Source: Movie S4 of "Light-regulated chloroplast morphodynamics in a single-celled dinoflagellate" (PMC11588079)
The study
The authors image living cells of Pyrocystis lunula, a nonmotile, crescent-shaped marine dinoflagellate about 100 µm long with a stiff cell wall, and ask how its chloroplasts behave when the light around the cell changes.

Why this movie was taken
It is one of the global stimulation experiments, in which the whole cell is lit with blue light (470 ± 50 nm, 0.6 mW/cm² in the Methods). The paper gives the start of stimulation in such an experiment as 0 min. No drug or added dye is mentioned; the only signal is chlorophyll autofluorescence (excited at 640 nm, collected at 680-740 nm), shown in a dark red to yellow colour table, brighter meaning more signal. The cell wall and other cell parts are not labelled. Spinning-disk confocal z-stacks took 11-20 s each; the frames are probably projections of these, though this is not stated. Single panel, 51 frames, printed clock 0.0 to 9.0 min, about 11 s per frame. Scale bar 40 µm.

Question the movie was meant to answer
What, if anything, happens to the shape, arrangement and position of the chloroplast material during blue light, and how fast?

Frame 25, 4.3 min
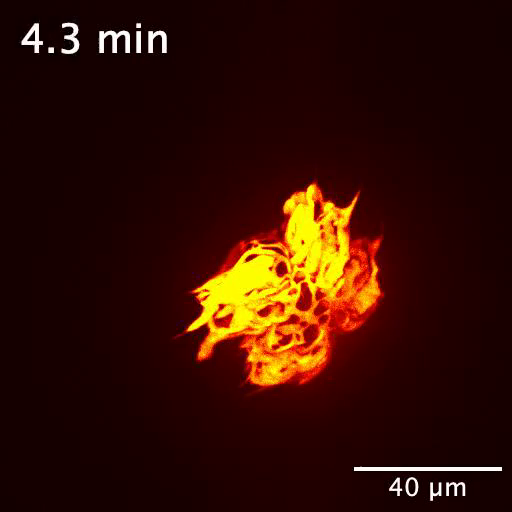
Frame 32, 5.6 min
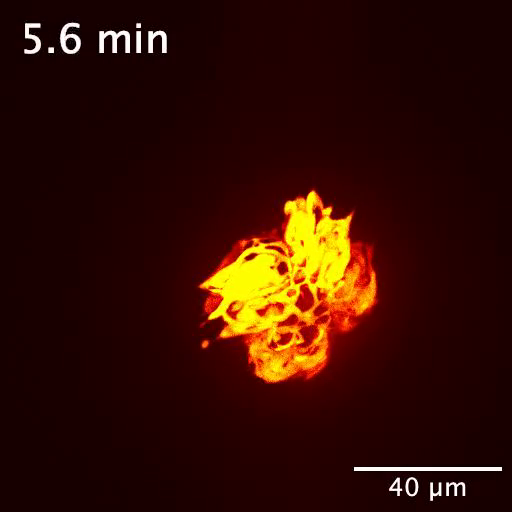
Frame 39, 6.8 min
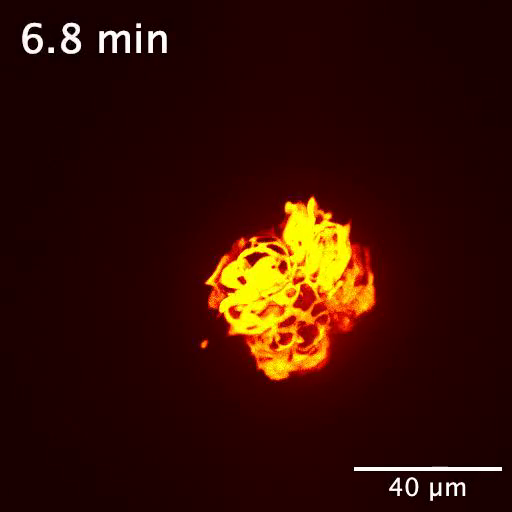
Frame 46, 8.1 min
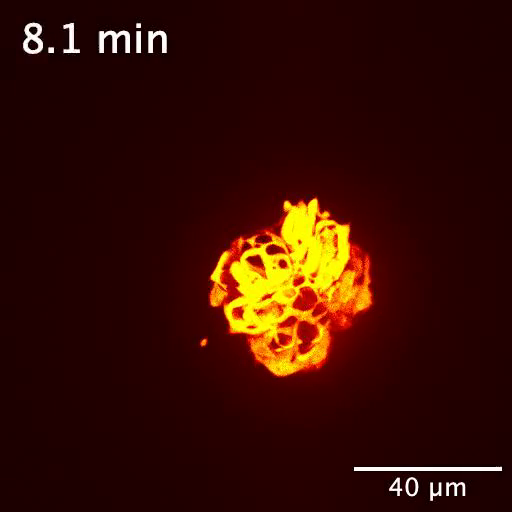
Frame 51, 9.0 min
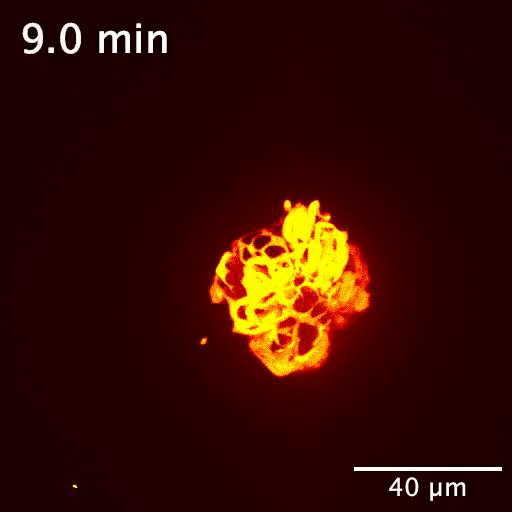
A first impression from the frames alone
A retreating tail forms a knob, then leaves a bead that stays put while its stump withdraws. Seen: the tail tip rounds into a knob by about 4.9 min, the neck thins near 5.0 min, and from about 5.4 min a 2-2.5 µm bead stays within about 1 µm of the same place to 9.0 min. A short stump still points at it until about 6.1-6.3 min, then blunts. The knob stopped before the neck failed, so a bead anchored to the cell edge or cortical cytoplasm, with the neck stretched until it gave way, is a plausible inference. A thin tubule pearling and pinching off is another. If it is a true envelope-bounded fragment, the gathering can divide a plastid outside normal division. A connection below chlorophyll detection remains possible.

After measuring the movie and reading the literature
A shrinking chloroplast net leaves one bead behind
In one recorded alga, as the chloroplast net pulls inward under blue light, the end of one strand appears to separate as a bead about 2 µm wide that stays almost still for nearly four minutes while the strand withdraws, but the movie cannot show whether it is cut off or still joined by a thread too faint to see.

Whether the bead is cut off is untested: that needs the raw z-stacks, a membrane or stroma label, or bleaching across the gap, none of which could be run here. The evidence is one event in one cell; 0 of 4 other independent movies leave such a bead.

What is seen is solid. The chloroplast net gathers to the centre under blue light. One tail on the lower arm retreats about 5 µm in 0.9 min (frames 22-27), then its tip stands still in frames 28-29. The bright link between this end and the net fades: the joining level falls from 396 at frame 28 to 74 at frame 32, with surround near 56. A bead about 2 µm wide remains. From 5.2 to 9.0 min its centre stays within about 1 µm, the net does not drift, and the nearest net material withdraws from 2 to 8 µm away.

Several measurements complicate the first reading. The bead is about 15 µm inside the original outline, so it is not held at the side wall. No long neck is drawn out; the tail slips past the bead. Halt and fading are one or two frames apart. The bead creeps about 1 µm, shrinks in area and brightens at its peak. The joining level stays slightly above the surround, and in frames 32-35 there is a faint excess toward a neighbouring strand.

Other movies urge caution. In S5 a knob looks separate for many frames yet travels inward and merges. In S8 two pieces look detached at 9.5 min and are gone by 10.5 min, presumably drawn in. In S6 an isolated bead in recovery later lies on a visible strand. Apparent isolation is therefore not proof of scission. What sets the S4 bead apart is that it stays put. I put scission at about 0.3, a chlorophyll-poor thread at 0.45 and an unrelated piece uncovered by the tail at 0.2.

The source paper does not report it. The two figures of this cell were viewed: Fig. 2A ends at 3 min and Fig. 3A at 4 min. The text infers permanent connection, but the analysis discards small unconnected labels, so a shed bead would probably be missed. The nearest opened paper shows actin anchoring of plant stromules (PMC5815851); the nearest in kind, tail-autotomy fission of mitochondria (PMC10998583), was read as abstract only. What is left as new is one apparent bead left behind in a dinoflagellate plastid net: a modest, checkable lead.

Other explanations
1) Chlorophyll-poor tubule still joins bead and net (about 0.45). For: S5, S6 and S8 behaviour; joining level slightly above surround. Against: the bead does not follow the net.
2) A separate piece or another strand's end at a different depth, uncovered as the tail slid past (about 0.2). For: the bead appears at the side of the tail end in frames 28-30; faint excess toward a neighbouring strand in frames 32-35; frames are probably projections. Against: the tail end halts at this place and is joined to it at high signal in frames 28-29.
3) Link left the imaged depth (about 0.03). The stack range of this recording is not stated.
4) Debris, hot pixel or compression artefact (about 0.02). Against: persists 22 frames and arises at the tail.
5) Pearling as the way of separating: no row of beads seen, not excluded.

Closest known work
Nearest opened: PMC5815851 (opened at passages): actin filaments act as anchor points that stabilise plant stromules. Same: a plastid extension held at a fixed site. Differs: stromules in plant epidermis; the passages read show no bead left behind.
PMC11588079 (source, opened): same cell and movie; contraction and conserved topology, no bead.
Nearest in kind but abstract only, not opened: PMC10998583, force-induced tail-autotomy fission of mitochondria. Same: a thin tail disconnects under pull. Differs: mitochondria, fission machinery shown.
PMC10726010 (abstract only): transient plastid-ER contact sites, a possible tether. PMC13627768 (abstract only): pearled mitochondria keep a continuous contour, so beads need not be cut off.
Left as new: one apparent strand-end bead left in place during light-driven gathering of a dinoflagellate plastid net. Six searches, titles and abstracts of open papers only, found no such report.

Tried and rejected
Field drift as cause of stationarity: net shift about 1 px or less. Hot pixel or debris: 22 frames, arises at the tail. Lateral cell-edge anchoring: bead about 15 µm inside the first outline. Fading bead: summed signal nearly constant. S6 distances in a check are wrong because the scale-bar search returned 13 px instead of about 120 px; not used. Many S6 and S8 blobs in a check are strand pieces at a fixed threshold, not beads, and are not counted. A check failed and was replaced by a check. Refusion after light-off could not be tested.

